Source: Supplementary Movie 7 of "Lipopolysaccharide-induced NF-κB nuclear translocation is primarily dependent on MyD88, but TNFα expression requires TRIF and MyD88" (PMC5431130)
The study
The authors use live single-cell imaging of immortalized mouse bone-marrow-derived macrophages (wild-type, or lacking the TLR4 adaptor TRIF, MyD88, or both) to test how each adaptor contributes to NF-κB movement and TNFα promoter activity after lipopolysaccharide (LPS).

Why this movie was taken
It is the NF-κB channel for the MyD88-deficient line (label "EGFP-p65 in MKO"). Green is EGFP fused to the NF-κB subunit p65, so it shows where p65 is in the cell; the authors compare its intensity in the nucleus and the cytoplasm. The cells also carry a TNFα promoter-driven mCherry reporter, not shown here. Cells received LPS (500 ng/mL) and imaging began immediately afterwards. Single panel, confocal, one optical plane about 0.96 µm thick, 40× objective with 2× zoom. One frame every 3 min; printed clock 0 to 897 min (about 15 h). No scale bar.

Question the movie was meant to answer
In macrophages without MyD88, does the distribution of p65 between cytoplasm and nucleus change after LPS, and if so when, how strongly and how often in each cell?

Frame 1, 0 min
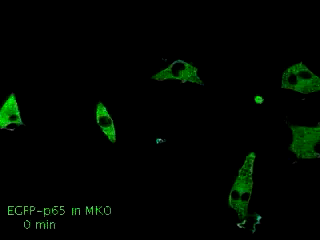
These macrophages are at rest with respect to NF-κB. EGFP-p65 fills the cytoplasm of every cell whose nucleus lies in the optical plane and is largely missing from the nucleus, which stands out as a dark oval. From other work, IκB proteins hold p65 dimers in the cytoplasm by masking their nuclear localisation signals and by favouring export. LPS bound to TLR4 normally activates IKK by two routes: MyD88 acts quickly from the plasma membrane, while TRIF acts after the receptor is internalised into endosomes. IKK marks IκBα for destruction and p65 enters the nucleus, where it induces genes including TNFα and IκBα itself; new IκBα then pulls p65 back out, which can produce repeated pulses.

These cells lack MyD88, so any early, receptor-driven entry should depend on TRIF, and the movie tests its delay, strength and repetition. LPS has only just been added, so the cytoplasmic p65 is the baseline and not evidence of a failed response.

The cells differ in p65 brightness, probably because they express different amounts of the fusion, so each cell's nuclear-to-cytoplasmic ratio matters more than its brightness. Two cells show paired dark ovals and are probably binucleate, which would let two nuclei sharing one cytoplasm be compared.

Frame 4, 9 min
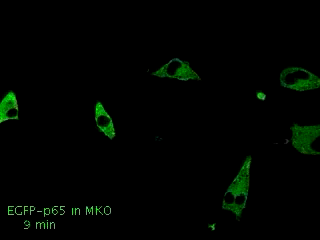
The macrophages still hold p65 in the cytoplasm nine minutes after LPS. Every nucleus in the plane stays dark through the interval, including both nuclei of the long tapered cell, so IκB is probably still largely intact. This is already a lag: in the authors' wild-type movie, nuclei are p65-poor at 3 minutes but most have filled by 9 and outshine their cytoplasm by 12. Losing MyD88 therefore probably removes the first entry, as expected if the TRIF route must wait for TLR4 to reach endosomes [PMC7904555]. Whether entry is late or absent cannot be told yet.

Several nuclei look wider and cleaner than at the start, most clearly in the bright cell at the field's edge. The optical plane probably now cuts them nearer their middle, so this should not be read as p65 export. The cells keep remodelling their edges, and the spindle-shaped cell puts out a small side protrusion and withdraws it within minutes.

One correction: the upper cell I called binucleate now shows its dark ovals joined, so it may have a single lobed nucleus.

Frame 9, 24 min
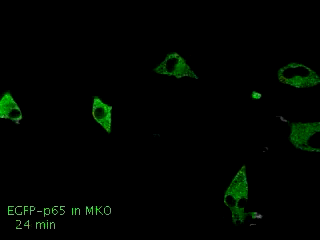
Most of these macrophages still keep p65 in the cytoplasm at 24 minutes, but the first entry may be starting in the spindle-shaped cell. From about 18 minutes its nucleus loses its near-black look and stays faintly filled. A small loss of IκB could do this, but so could cytoplasmic light from above or below the nucleus, so it needs to keep rising to count. The bright edge cell's nucleus, both nuclei of the tapered cell, and those of the dimmer cells remain clearly p65-poor.

The authors' wild-type macrophages have strongly nuclear p65 by 12 minutes, so the weak response at 24 fits the loss of the fast MyD88 route, with TRIF signalling still building.

The tapered cell's long tip leaves the plane between 12 and 15 minutes, but it is not withdrawn: transmitted light of the same field shows the process still fully extended, now arching above or below the plane. The cell also spreads at its opposite, nuclear end. The upper cell at the field's edge now shows one continuous, bean-shaped nucleus, supporting the earlier correction.

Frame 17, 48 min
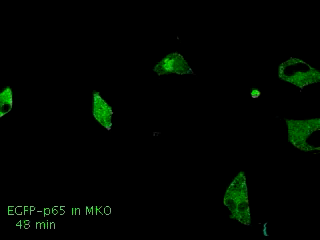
TRIF-side signalling has probably now reached IKK, because p65 enters the nucleus in three of the six macrophages, each on its own schedule. The spindle-shaped cell's nucleus fills between 24 and 33 minutes, then stays level with the cytoplasm; a small dark spot, probably a nucleolus, suggests that the plane still cuts the nucleus. The triangular cell starts at 27 minutes and goes further: from about 36 to 42 minutes p65 is brighter where the dark oval was than in the surrounding cytoplasm, reaching nearly twice it by 48, which stray cytoplasmic light cannot explain. Both nuclei of the tapered cell fill later and only partly, from about 36 minutes to roughly 0.4 of the cytoplasm at 45 to 48, in near step, as a shared pool of freed p65 would predict.

The bright cell at the edge keeps a dark nucleus, so brightness does not predict early response. The two opposite edge cells also remain p65-poor. Cells may differ in TLR4 uptake or TRIF signalling strength. No nucleus has clearly emptied again yet.

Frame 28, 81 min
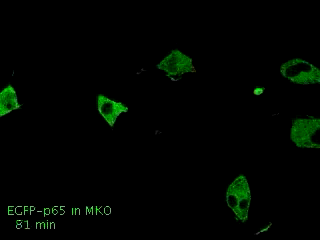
The macrophages that responded first now end their first p65 pulse, probably because newly made IκBα strips p65 from DNA and carries it back to the cytoplasm. In the triangular cell, nuclear p65 stays high through about 63 minutes, matches the cytoplasm by 75 and is about half of it at 81. The spindle-shaped cell starts to empty at about the same time, near 66 minutes, but clears faster: its nucleus is down to roughly a fifth of the cytoplasm by 81, while the cytoplasm stays bright, which argues against bleaching. Both nuclei of the tapered cell decline together and are almost clear by 81, as expected if one cytoplasm supplies the IκBα. So a complete entry-and-exit cycle runs without MyD88, probably on TRIF-side signalling.

The bright edge cell is probably a late responder. Its full-sized dark oval turns steadily hazier from about 48 minutes and is filled by 69, leaving a small dark spot, probably a nucleolus, and a broad nuclear area begins to darken again at 81. The upper opposite-edge nucleus stays p65-poor, and its neighbour's is too cut off to judge.

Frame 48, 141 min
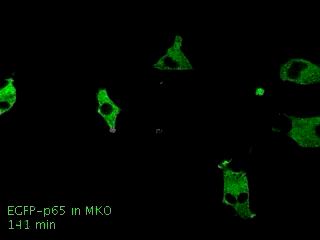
The macrophages have re-established cytoplasmic retention of p65, and no clear second pulse starts in this hour. The triangular cell completes its exit, its nucleus sharply p65-poor from about 90 to 93 minutes. The spindle-shaped cell's nucleus is fully dark by 99, and both nuclei of the tapered cell remain dark. Resynthesised IκBα probably holds p65 out, perhaps helped by A20, an NF-κB-induced inhibitor that shuts off the kinases destroying IκB [PMC9277462].

The bright edge cell now completes a pulse too: between 84 and 93 minutes two hazy areas darken into two sharp p65-poor ovals, so the cell is probably binucleate or has a lobed nucleus. The gradual filling from 48 to 69 minutes and this equally gradual clearing fit entry and exit, although the cell also moved at the field's edge. The upper opposite-edge nucleus turns faintly hazy from about 105 to 135 minutes, reaching only some 0.15 of its cytoplasm, which could be a weak, late entry or a shifted plane.

The tapered cell keeps ruffling, and small p65-free vacuoles gather near its far end, possibly macropinosomes.

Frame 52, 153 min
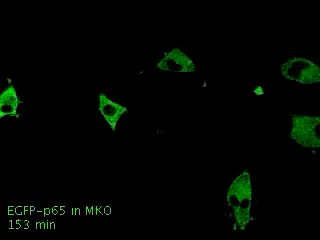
The macrophages remain in the quiet phase after their first p65 pulse. The triangular cell's nucleus and both nuclei of the tapered cell stay sharply p65-poor, so IκB-mediated retention probably still outweighs any remaining TRIF-driven IKK activity. The spindle-shaped cell's nucleus turns hazier, to nearly a fifth of its cytoplasm by 153 minutes, but that is too little, in too few frames, to call a second entry. The upper opposite-edge nucleus is clearly darker again, so its earlier haze has not become sustained entry. The visible part of its neighbour's nucleus is also p65-poor.

The cytoskeleton is far more active than p65 transport. The tapered cell loses the ruffle on its body by 144 minutes, and its nuclear end rounds and spreads again with a ruffle at the tip by 150, probably by actin assembly. Its opposite end has not retracted: transmitted light of the same field shows the long process extended throughout, mostly outside the optical plane. The small vacuoles persist where that process leaves the body, consistent with macropinosomes but not proof of uptake.

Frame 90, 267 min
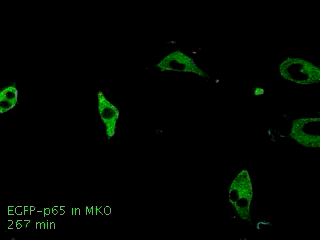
Most of these macrophages hold p65 in the cytoplasm for nearly two more hours, but the spindle-shaped cell may be re-entering weakly. Its nucleus fills to about 0.3 of the cytoplasm around 165 to 180 minutes, clears by 216, and rises to 0.3 again around 252. Its outline shrinks only slightly and the haze is even, so weak p65 entry is more likely than cytoplasm overlapping the nucleus, though both rises are far below the first pulse. Their spacing, some 80 minutes, is close to the roughly 1.5-hour NF-κB oscillations seen in other cells [PMC9277462]; residual IKK activity or secreted TNF could drive them.

The triangular cell's nucleus and both nuclei of the tapered cell stay p65-poor in the same plane, so a general focus drift does not explain the change. The bright edge cell keeps two separate p65-poor ovals from 171 minutes, strengthening the binucleate reading. The lower opposite-edge cell brings much more of its nucleus into view by 249 to 267 minutes, confirming exclusion there too.

The tapered cell keeps ruffling, and a vacuole beneath a side ruffle at 249 minutes fits macropinocytosis.

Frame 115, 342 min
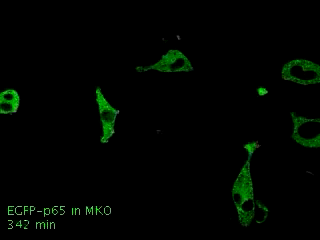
The macrophages mostly still retain p65 in the cytoplasm nearly six hours after LPS. Both nuclei of the tapered cell, the triangular cell's nucleus and both opposite-edge nuclei stay p65-poor, so IκB probably still outweighs any residual IKK activity there. The spindle-shaped cell is again the exception: its nucleus stays hazy and rises to about 0.4 of its cytoplasm around 336 minutes, some 85 minutes after the previous rise, with smaller dark spots, probably nucleoli, inside a full-sized nucleus. That favours a third weak entry, although the cell has also lengthened.

The upper opposite-edge nucleus keeps a deep cytoplasmic indentation.

Motility continues independently of visible p65 transport. The triangular cell's thick processes appear on one side and then, by 342 minutes, the other, but transmitted light of the same field shows thin processes standing on both sides, so cytoplasm is mainly swelling in and out of the plane. The tapered cell ruffles at the tip of its standing process by 330 minutes, and by 342 a p65-rich tip and neck fill the plane. The p65-rimmed loop beside its nuclear end is probably a curved ruffle or macropinocytic cup; closure is not shown.

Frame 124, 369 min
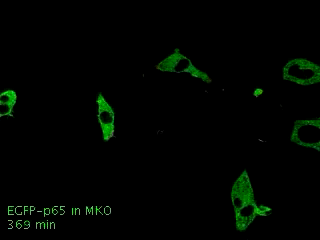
The macrophages still keep p65 mainly in the cytoplasm past six hours, and the spindle-shaped cell ends its latest weak rise. Its nucleus falls from about 0.4 of the cytoplasm near 339 minutes to about 0.1 by 366 to 369, with a sharp edge again. A brief partial loss of IκB followed by recapture would do this; some cytoplasm overlapping the nucleus while the cell was stretched may add to it. Every other nucleus in view stays p65-poor, so IκB retention probably still outweighs residual TRIF-driven IKK activity.

Actin-driven shape change is much faster. The triangular cell's processes appear to vanish at 348 and 360 minutes and return at 351 and 366, but transmitted light of the same field shows long processes on both sides throughout, with a ruffling tip; cytoplasm and ruffles are moving through the plane along standing processes. The tapered cell's p65-rimmed loop is gone by 348 with no large new vacuole beside it, which favours a collapsed ruffle over a closed macropinosome. Its long process likewise drops out of the plane by 360 without retracting, and by 369 a folded ruffle erupts beside one nucleus, with p65 still excluded.

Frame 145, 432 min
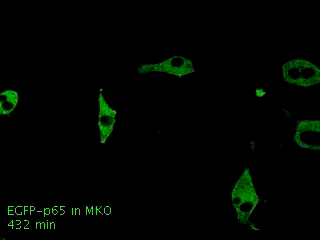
The macrophages still keep p65 mainly in the cytoplasm after seven hours, so the early pulse remains the only strong NF-κB entry. The triangular cell's nucleus and both nuclei of the tapered cell stay sharply p65-poor, as do those of the edge cells. The spindle-shaped cell's nucleus turns hazy again from about 390 minutes, reaching only about 0.25 of its cytoplasm near 417 before easing. A further weak entry, leakage past IκB, or cytoplasm overlapping the nucleus could explain this.

The upper opposite-edge cell shows two separate p65-poor ovals by 432 minutes, so the indentation I described is probably a deep cleft in a lobed nucleus or the gap between two nuclei.

The triangular cell's p65-rich process fills on one side by 420 minutes and on the opposite side by 432. Because thin processes stand on both sides in transmitted light, this is cytoplasm and ruffling shifting between existing processes, not a new front each time. The tapered cell loses its side ruffle by 378 and looks compact in the plane while its long process stays out; the p65-containing patches beyond its far tip are parts of that process arching back into the plane.

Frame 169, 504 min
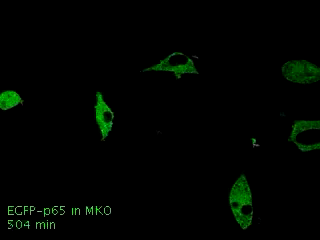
The macrophages mostly keep p65 in the cytoplasm past eight hours, while one of them captures a p65-bright body. This small body, probably a remnant of another cell, has lain free since the start. At 447 to 450 minutes the lower opposite-edge cell branches a process toward it, and by 462 the body has been drawn to the cell's edge. It then stays attached, as in the first step of clearing debris; engulfment is not shown.

The upper opposite-edge cell loses its two clear p65-poor ovals between 501 and 504 minutes and is evenly filled, although its outline is barely smaller. Transmitted light shows the cell drawing in its edges, so nuclear envelope breakdown at mitotic entry is the most likely cause; p65 would then mix without IKK activation. The bright edge cell also loses most of its oval by 504, which is less clear because its ovals have come and gone since 456.

The spindle-shaped cell's haze clears again by 450, so IκB retention probably still holds there, as in the triangular and tapered cells. The tapered cell's outlying patches become continuous with its tip by 456, then leave the plane by 468 while the process stays extended.

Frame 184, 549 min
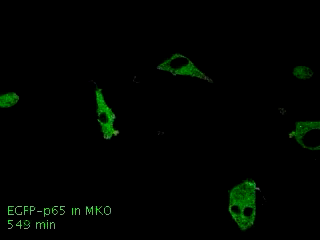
Two macrophages round up in this interval, probably to divide. The upper opposite-edge cell's even profile shrinks to a small, dim disc by 519 minutes because the cell lifts off and becomes a tall, refractile sphere in transmitted light of the same field, from about 510 on. The bright edge cell does the same from about 510 to 516, its ovals gone and p65 even. Loss of the nuclear envelope in mitosis would mix p65 through the cell, so neither is evidence of NF-κB entry; chromosomes are unseen, and neither cell cleaves by 549.

In the cells that stay spread, the triangular cell and both nuclei of the tapered cell remain p65-poor. The spindle-shaped cell's nucleus reaches about a third of its cytoplasm at 522 to 531 minutes, as a wide, faintly divided area, then is smaller and darker by 549. A weak re-entry is likely, but the nucleus also turns or changes lobes as it moves from one flank toward the other, so the size of the rise is uncertain.

The tapered cell's standing process arches into view by 519, and the cell ruffles beside its nuclei, then broadens at its far end by 549.

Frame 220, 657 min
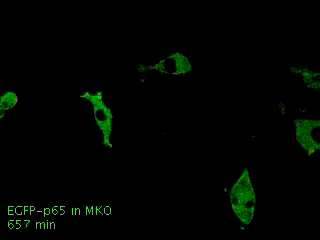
The two rounded macrophages now take different paths. The bright edge cell begins to spread again by about 579 minutes; transmitted light of the same field shows a second rounded body beside it from 588, and p65-poor ovals return by 594, as expected if it divided and rebuilt its nuclei. The cleavage itself lies outside the field. The upper opposite-edge cell stays round for about 100 minutes, then contorts at 606 to 609 and breaks into several rounded bodies by 615 to 627, leaving a flat remnant. Its p65 splits into patches and loops to match. Death after prolonged mitosis, or a multipolar division of a binucleate cell, could do this.

In cells with readable nuclei, p65 stays mainly cytoplasmic. The triangular nucleus is sharply dark, while the spindle-shaped cell's hazy rise to about 0.3 near 612 to 627 minutes clears by 645, again a possible weak entry. The tapered cell's dark ovals shrink unequally: at 639 one nearly vanishes while the other is clear. Nuclei sharing a cytoplasm should fill together, as in the first pulse, so a tilted plane is more likely.

The spindle-shaped cell lengthens and forks at one end.

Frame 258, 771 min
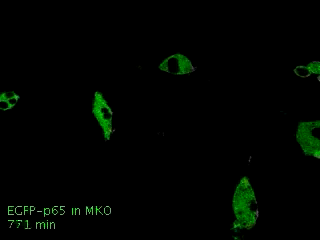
The macrophages still hold p65 mainly in the cytoplasm near thirteen hours, with no second strong pulse, so IκB retention probably continues to outweigh any residual TRIF-driven IKK activity. The spindle-shaped cell's nucleus is hazier at about 693 to 735 minutes, to roughly 0.25 of its cytoplasm, then shows two dark p65-poor lobes by 753 to 771. Weak entry and a turning, lobed nucleus are hard to separate here. In the tapered cell, one dark oval fades from view after 714 while the other stays clear, which favours plane shift.

The bright edge cell, after its probable division, goes from even at 684 to two p65-poor ovals by 690 and three by 732. It may have three nuclei, a multilobed nucleus or large vacuoles.

The upper opposite-edge cell remains broken into several rounded bodies in transmitted light. In the plane it consolidates into a p65-rimmed oval joined to a filled body. The oval could be a nucleus under thin cytoplasm, a bleb or a vacuole; retained EGFP-p65 argues that the pieces have not all lysed.

The triangular cell shows less p65 in its processes from 714, although both still stand in transmitted light, and its nucleus is sharply dark throughout.

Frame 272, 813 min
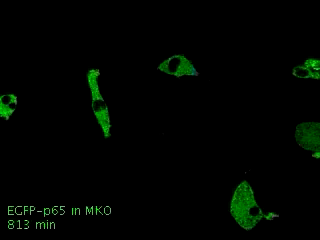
The macrophages with readable nuclei still hold p65 in the cytoplasm past thirteen hours, but the lower opposite-edge cell probably enters mitosis. Its nucleus is clearly p65-poor at 786 minutes and still visible at 795 to 798; by 801 it is gone and p65 is even. In transmitted light of the same field the cell withdraws its processes between 792 and 804 and rounds up by 807. Nuclear envelope breakdown would mix p65 without IKK activation, so I would not call this a second pulse, although chromosomes are unseen. The p65-bright body it captured earlier still sits at its edge.

The spindle-shaped cell's two lobes merge into one hazy area from 777 minutes, still well below its cytoplasm. It then lengthens quickly, sending out a thin process with a flared tip by 807 that thickens by 813, probably as actin-driven protrusion draws cytoplasm forward; transmitted light confirms that this extension is real.

The triangular cell's standing process crosses the plane only in patches, the tapered cell throws a side ruffle by 813, and their visible nuclei stay dark. The bright edge cell drops from three clear ovals to two.

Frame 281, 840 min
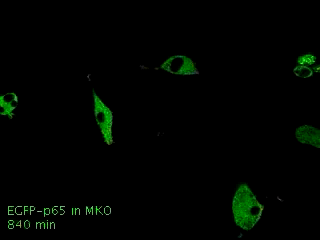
The lower opposite-edge cell divides at the end of this interval. It stays rounded, dim and nearly even through 837 minutes, as expected for a mitotic cell without a nuclear envelope, and at 840 it becomes a longer body with a waist. Transmitted light of the same field shows a round half pinching away at its far side at the same moment. About 40 minutes separate loss of its nucleus from this cleavage.

The other readable macrophages still keep p65 mainly in the cytoplasm at fourteen hours. The spindle-shaped cell shortens after its rapid extension, and its broad, hazy nuclear area becomes a smaller, darker oval by 840, which fits a nucleus turning in the plane or the end of another weak rise.

The upper opposite-edge cell's p65-rimmed oval and granular body separate in this plane, and transmitted light shows separate rounded bodies, one of them shrunken and refractile, so fragmentation of a dying cell is likely. The bright edge cell regains a third dark oval, and its thinly rimmed bulges make vacuoles more plausible for some of them.

The tapered cell withdraws its side ruffle by 822 minutes, while faint patches beyond the triangular cell belong to its standing process.

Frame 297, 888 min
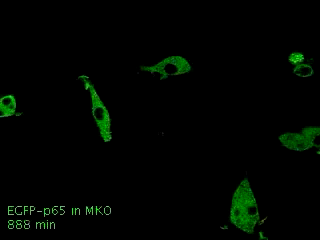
The lower opposite-edge cell completes its division. Its two halves are already separate, dim, rounded profiles at 843 minutes, and transmitted light of the same field shows two round cells pressed together. Both then spread and turn angular by 888. The profile beyond the cleft shows a p65-poor area by 885 to 888, probably a re-formed nucleus that again excludes p65, while the nearer one stays almost even. The bright body beside the cleft is the remnant the parent captured near 450 to 462 minutes, carried through division on the outside.

Elsewhere IκB retention probably persists: the triangular and spindle-shaped cells keep dark nuclei, and the spindle-shaped cell extends a process by 888. The tapered cell's ovals fade around 864 to 873, then both reappear by 888, as a shifting plane would produce.

The upper opposite-edge cell's granular body rounds up beside the p65-rimmed oval, and the smaller fragment fades. Transmitted light shows a granular sphere, a pale vesicle and a shrunken, refractile piece, which makes cell death likely, though no death marker is present.

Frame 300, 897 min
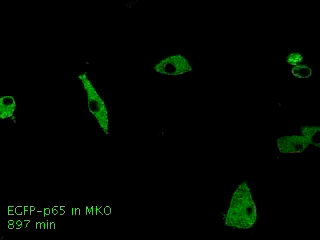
The macrophages end the movie with p65 mainly in the cytoplasm. The only strong NF-κB response in these MyD88-deficient cells is one delayed pulse: entry from about 24 to 48 minutes in three of the six original cells, probably later in a fourth, and exit by about 93. TRIF-side signalling probably drove it, and resynthesised IκB with weakened IKK activity probably prevented a strong repeat. The spindle-shaped cell alone showed several partial rises later, reaching only a quarter to two fifths of its cytoplasm.

The triangular and spindle-shaped nuclei stay dark. The triangular cell's process leaves the plane by 891 minutes but still stands in transmitted light, and the spindle-shaped cell's tip ruffle splits into arcs, then collapses. The tapered cell's ovals both fade at 894, but only one is dark again at 897, which again favours plane shift over p65 entry.

The daughters now meet only at a narrow junction, and the nearer shows a small p65-poor patch, probably its nucleus coming into view. The upper opposite-edge cell's granular body and p65-rimmed oval persist beside a shrunken piece, so its death is likely but unproven.

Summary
In these MyD88-deficient macrophages, IκB probably holds EGFP-p65 in the cytoplasm until LPS-bound TLR4, working through TRIF, activates IKK and IκB is destroyed. At 0 to 9 minutes every readable nucleus is p65-poor. Three of the six cells then respond on separate schedules: the spindle-shaped cell's nucleus fills from about 24 to 33 minutes, the triangular cell's from 27, exceeding its cytoplasm by 36 to 42, and both nuclei of the tapered cell fill partly from about 36. The bright edge cell probably follows, filling from 48 to 69. Exit is under way by 66 to 81 minutes and complete by about 93, probably because NF-κB induces new IκBα, which carries p65 back out.

From then to 897 minutes readable nuclei stay mostly p65-poor, except for repeated weak rises in the spindle-shaped cell. The cells keep ruffling throughout; the triangular and tapered cells' long processes stand the whole time, and mostly move in and out of the plane. One edge cell captures a free, p65-bright body at 450 to 462 minutes and later divides. Another edge cell probably divides, and a third rounds up and breaks apart.

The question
Yes, p65 distribution changes without MyD88. Three of six cells show one clear pulse, and a fourth probably does, entering at about 24 to 69 minutes and leaving by about 93. Nuclear p65 reaches nearly twice the cytoplasm in the triangular cell, matches it in the spindle-shaped cell and reaches about 0.4 of it in the tapered cell. The upper opposite-edge cell reaches at most 0.15, near 126 minutes. It is delayed: in the authors' wild-type movie most nuclei have filled by 9 minutes. In their movie of cells lacking both adaptors no such entry is seen, so the response probably needs TRIF. The frames at 24 to 81 minutes show the pulse; those at 0 and 141 show exclusion before and after.

How often is less certain. The spindle-shaped nucleus rises to 0.25 to 0.4 of its cytoplasm near 171, 252, 339, 417, 528 and 627 minutes, about 80 to 110 minutes apart, close to the roughly 1.5-hour oscillations known elsewhere [PMC9277462]. The nucleus keeps most of its size in the early rises and neighbours stay dark, so weak re-entry is likely, but later rises coincide with turning of the nucleus. The authors' TNFα reporter movie of this field shows no visible rise in any cell, although weak signal could be hidden.

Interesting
The tapered cell's two nuclei fill and empty nearly together, while neighbouring cells differ. The variation may therefore arise upstream of nuclear import, in TLR4 uptake or TRIF signalling. I am confident of the synchrony, but it is one cell. Imaging many binucleate cells in z-stacks, with labelled LPS and a nuclear marker, would test this.

The lower opposite-edge cell lost its nucleus from view at 801 minutes, cleaved at 840 and left two daughters, and transmitted light of the same field confirms it. It had shown no clear p65 pulse, but much of its nucleus was out of the field, and the bright edge cell probably pulsed and also divided, so a link between weak NF-κB activation and cycling is unsupported. Even p65 in a rounded cell should be scored as mitosis, not entry; a histone reporter would separate them.

The upper opposite-edge cell rounded at about 507 to 516 minutes, stayed round for about 100 minutes and fragmented from 606 to 627. Failed mitosis of a binucleate cell is the simplest guess. TRIF-driven death through RIPK3 and caspase-8 is known when inhibitor-of-apoptosis proteins are absent [PMC4346630], but nothing here reports it. A histone reporter, membrane-integrity dye and caspase reporter, with unstimulated and double-knockout controls, would test these.

